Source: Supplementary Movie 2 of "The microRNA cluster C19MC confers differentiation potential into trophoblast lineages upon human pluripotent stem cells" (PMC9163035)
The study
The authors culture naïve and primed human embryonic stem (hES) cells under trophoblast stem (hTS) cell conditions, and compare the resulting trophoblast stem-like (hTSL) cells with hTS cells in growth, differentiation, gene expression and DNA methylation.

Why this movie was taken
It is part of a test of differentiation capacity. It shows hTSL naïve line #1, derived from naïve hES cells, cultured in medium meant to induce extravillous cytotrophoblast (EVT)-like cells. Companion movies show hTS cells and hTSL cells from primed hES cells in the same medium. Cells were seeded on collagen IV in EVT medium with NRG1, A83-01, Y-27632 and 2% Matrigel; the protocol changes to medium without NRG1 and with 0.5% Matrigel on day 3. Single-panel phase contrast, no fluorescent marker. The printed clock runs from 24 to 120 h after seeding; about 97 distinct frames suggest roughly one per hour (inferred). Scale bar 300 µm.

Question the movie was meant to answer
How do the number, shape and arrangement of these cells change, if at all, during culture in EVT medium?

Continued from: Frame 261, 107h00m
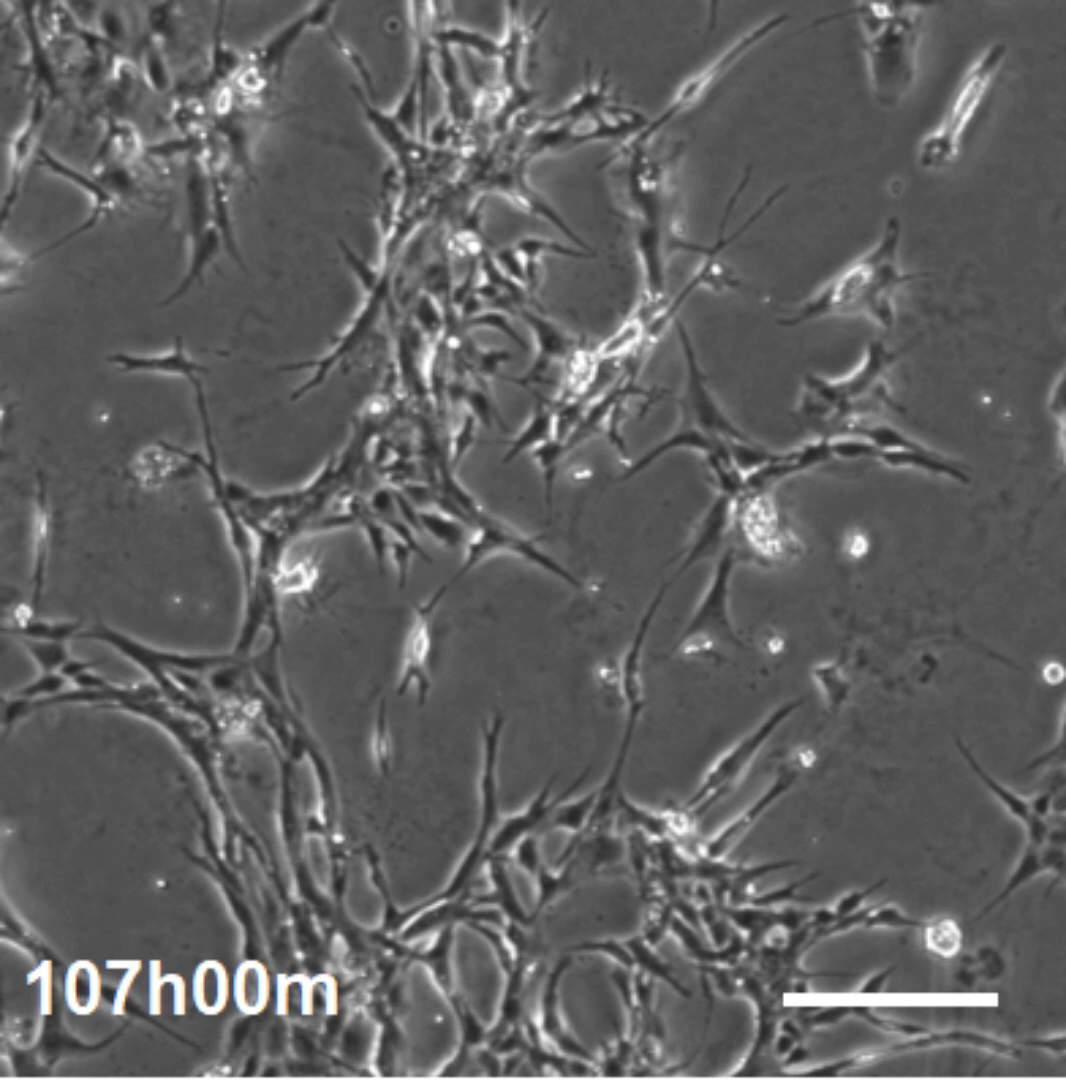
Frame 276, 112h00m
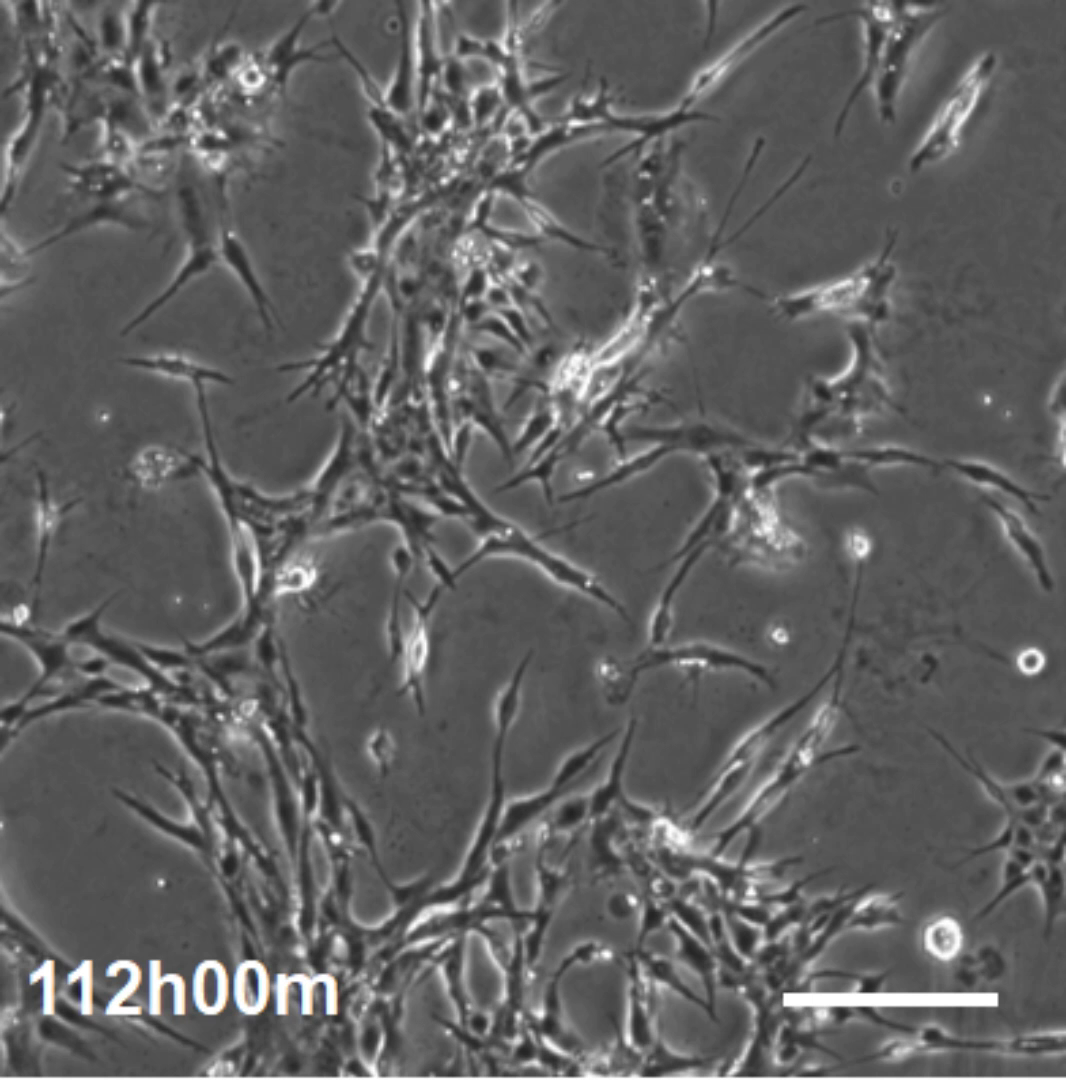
Cells continue to reverse course, so the network turns over without settling. The free compact cell re-elongates by 108 h, heads back to the lowest group and meets its upright spindles by about 109 h, while a thin process extends the opposite way and reaches a round body by 110-111 h. Probably opposing protrusions compete, and matrix or neighbour contact decides which end wins.

The star is remodelled in the same way. Its triangular cell lets go and becomes a free, curved spindle by 111 h, and its link with the lowest group thins and parts by 112 h. Its upper process withdraws as the left arm approaches the central cluster, and its right arm advances at roughly 35-40 µm/h, its leading cell barely attached.

At upper right, a broad body separates into two slender cells without visible rounding, so overlap explains this as well as division. At the right edge, though, a cell of the small group there is a bright sphere at 109 h and two dark bodies lie beneath it at 110 h, a probable division. The round body above that group shifts only about 35 µm in five hours and stays round, too long for ordinary mitosis; whether it is attached is unclear.

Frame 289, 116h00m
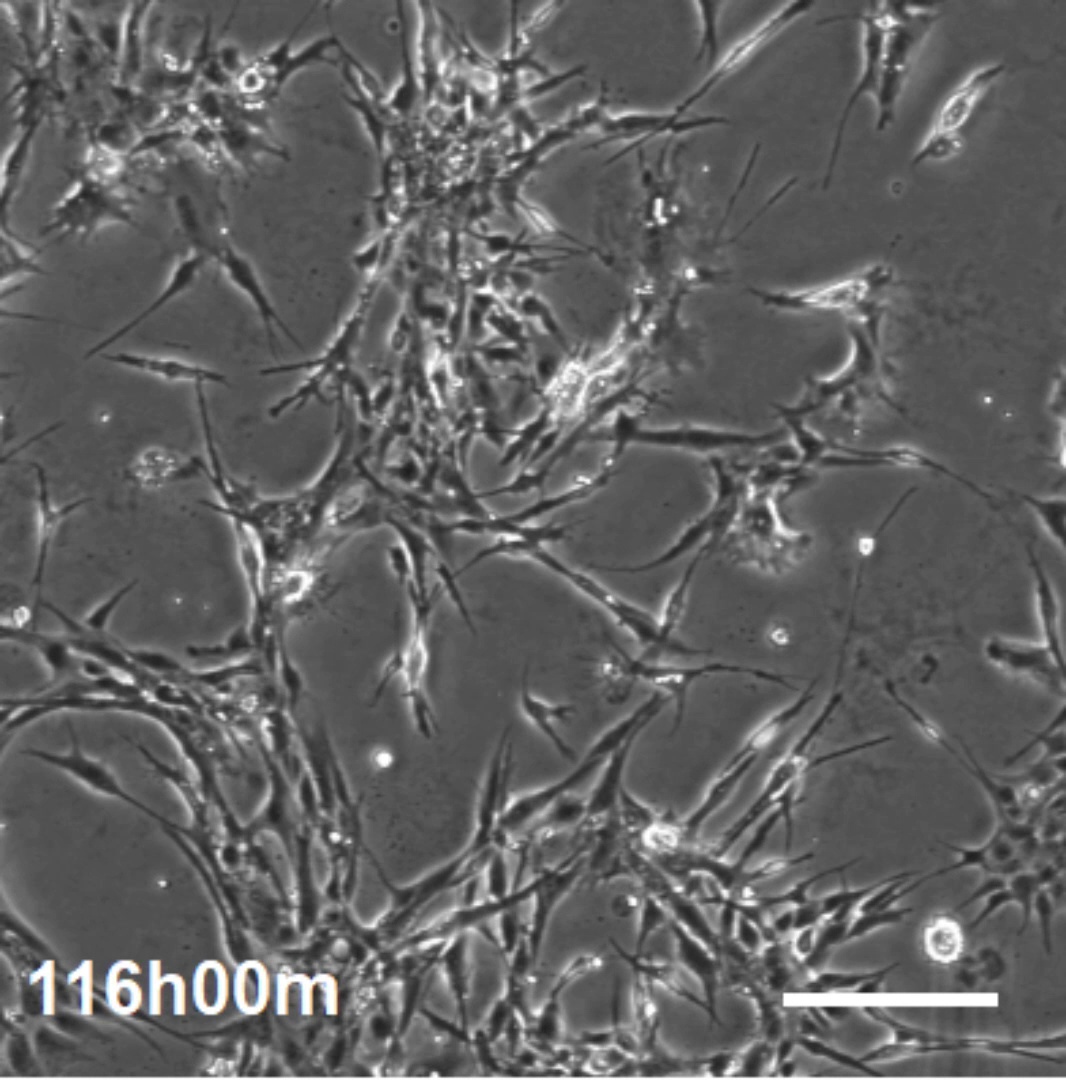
The cells are joining the central cluster to the star while shedding others, so the network stays dynamic to the end. The central cluster's right leg advances at roughly 20 µm/h, touches the star's lower arm by about 114-115 h and remains there. The star's left arm also reaches the central cluster, and the lowest group's peak appears to meet the curved spindle by 116 h.

Release is stepwise in the lowest group's upright column: its tip cell compacts at 114 h on a thin tether, then is free and many-pronged by 115 h. This fits tension pulling a weak link apart. At the same moment a cell at the column's base rounds into a bright ring, and by 115 h two short dark spindles stand there, so its mitotic rounding probably helped loosen the column.

The round body near the right edge gives way between 112 and 113 h to a broad, flat cell, so after at least six hours of rounding it was still able to adhere and spread. Conversely, a small body near mid-field shrinks to a bright sphere by 114 h, probably detaching or dying.

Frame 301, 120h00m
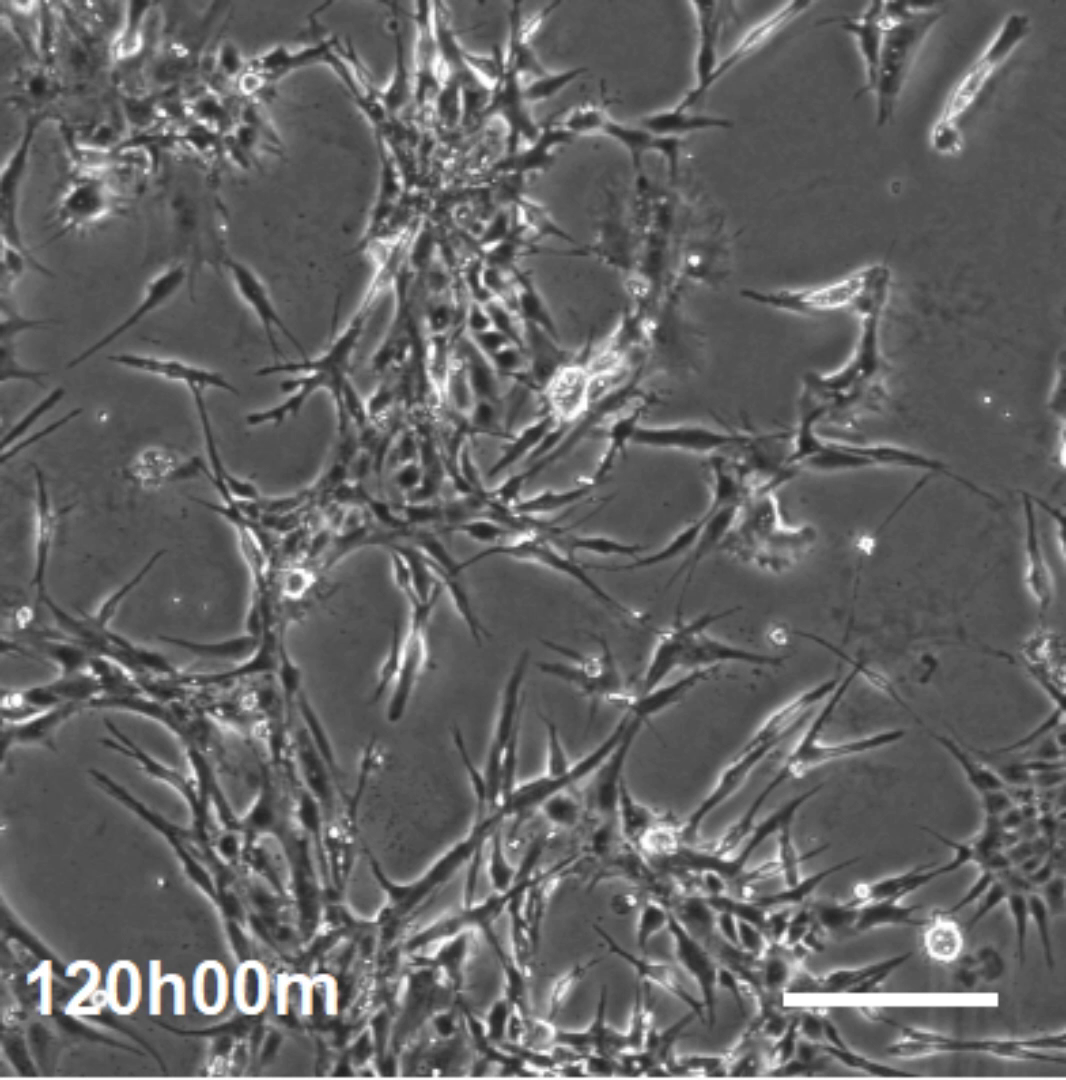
The cells end the movie still exchanging partners. The released many-pronged cell turns back, crawling roughly 20 µm/h to rejoin the lowest group's arm by about 119 h. The central cluster's right leg meets the curved spindle, but by 118 h its end contracts into bright fragments, then thins. The adjacent cell re-spreads as a star and touches the lowest group's peak by 119-120 h, so that group probably captures it as the leg's adhesion fails. The small bright sphere near mid-field breaks into granular fragments by 117 h, which stay at the tip of a neighbouring process, so that cell probably died. The lower-right round cell never re-spreads.

Over four days, sparse, mostly round cells became a much denser population of spindles and stars in branched networks, through delayed spreading, repeated division and some immigration. Interior growth outpaced the field's rim: cells cover about 52% of the central region now, against 5% at 24 h. At the right edge, cells pack closely with spindles radiating outward, so my "no sheets" reading needs softening: tight patches exist locally. Elongation, loose contacts and dispersal fit EVT-like conversion, but without markers identity stays unproven, and continued mitosis suggests many cells are not yet mature EVTs.

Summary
Trophoblast stem-like cells adhere to collagen IV and laminin-rich Matrigel, extend protrusions, crawl and divide. ROCK inhibition, with NRG1 early, probably favours spreading; A83-01 may sustain growth more than maturation, since in hTS cells it lowered HLA-G and raised cell number (PMC10176266). At 24 h the cells were sparse and mostly compact, with only a few spread. They converted one at a time: about seven were elongated by 36 h and roughly 18 by 49 h. Isolated founders became groups in place from about 40 h, and by 68 h spindles and stars formed branched clusters with gaps. Elongated cells repeatedly rounded for an hour or so, appeared as a doublet and re-spread as two, clearly at 69-70, 72-73, 83-85 and 92-94 h. From about 70 h cells repeatedly left, crossed open matrix at roughly 20-50 µm/h and joined other groups. One bridge parted by 85 h and was rebuilt by 88 h, suggesting weak adhesions under traction; it opened again at 92 h when its cell divided. By 103 h central cells had gathered into thicker strands, and by 120 h dense networks covered about 45% of the field, against 6% at 24 h. Dispersal began before the scheduled 72 h medium change, so that change need not have triggered it. A few cells degenerated or never spread.

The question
The movie answers it clearly for shape and arrangement, largely for number, and not for identity. Compact single cells (24 h) became spindles and stars in open clusters (68 h), then connected networks with migrating free cells (91, 103 h), and finally a much denser population with local tight patches (120 h). Number rose mainly by division inside the field: round-doublet-respread sequences recur, and cover grew more in the central region (5 to 52%) than along the rim (4 to 35%). Cells also enter across the edges, and overlap prevents an exact count. In the companion movies, hTS cells go the same way (cover about 7 to 60%), while primed-derived cells in the same medium stay sparse and mostly round (about 6 to 5%), so neither the medium nor ROCK inhibition alone makes cells spread and multiply. Elongation, loose contacts and dispersal are consistent with EVT-like differentiation, but without EVT markers they could also reflect motile, dividing progenitors.

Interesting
1. Cells convert very asynchronously; one at upper right elongated only around 79-80 h. This could reflect different starting states or uneven local matrix. The timing spread is certain, the cause is not. Time-lapse with a TEAD4 or ITGA2 reporter, on uniform versus patterned matrix, could separate these.

2. At 120 h closely packed cells at the right edge have spindles radiating outward, and the central network also has compact areas. The right-edge patch was only a few cells at 105 h, and a probable division is seen there at 109-110 h, but cells also enter across the edge. These patches could be progenitor-like cores releasing EVT-like cells, or just crowding. The pattern is clear locally, the interpretation is a guess. Staining for HLA-G, E-cadherin and TP63, plus lineage tracing of core cells, would test it.

3. Long, process-bearing cells still divide. A bridging cell rounded by 92 h, was a doublet at 93 h and was replaced by elongated cells at 94 h, and similar sequences occur elsewhere up to about 115 h. In placental cell columns the proximal cells proliferate whereas HLA-G-positive distal cells and EVTs show no mitosis (PMC6200260), so the dividing spindles may resemble early column cells rather than mature EVTs. That cells divide is near certain; their stage is a guess. An H2B reporter imaged every few minutes, then EdU with HLA-G, would show which cells divide.

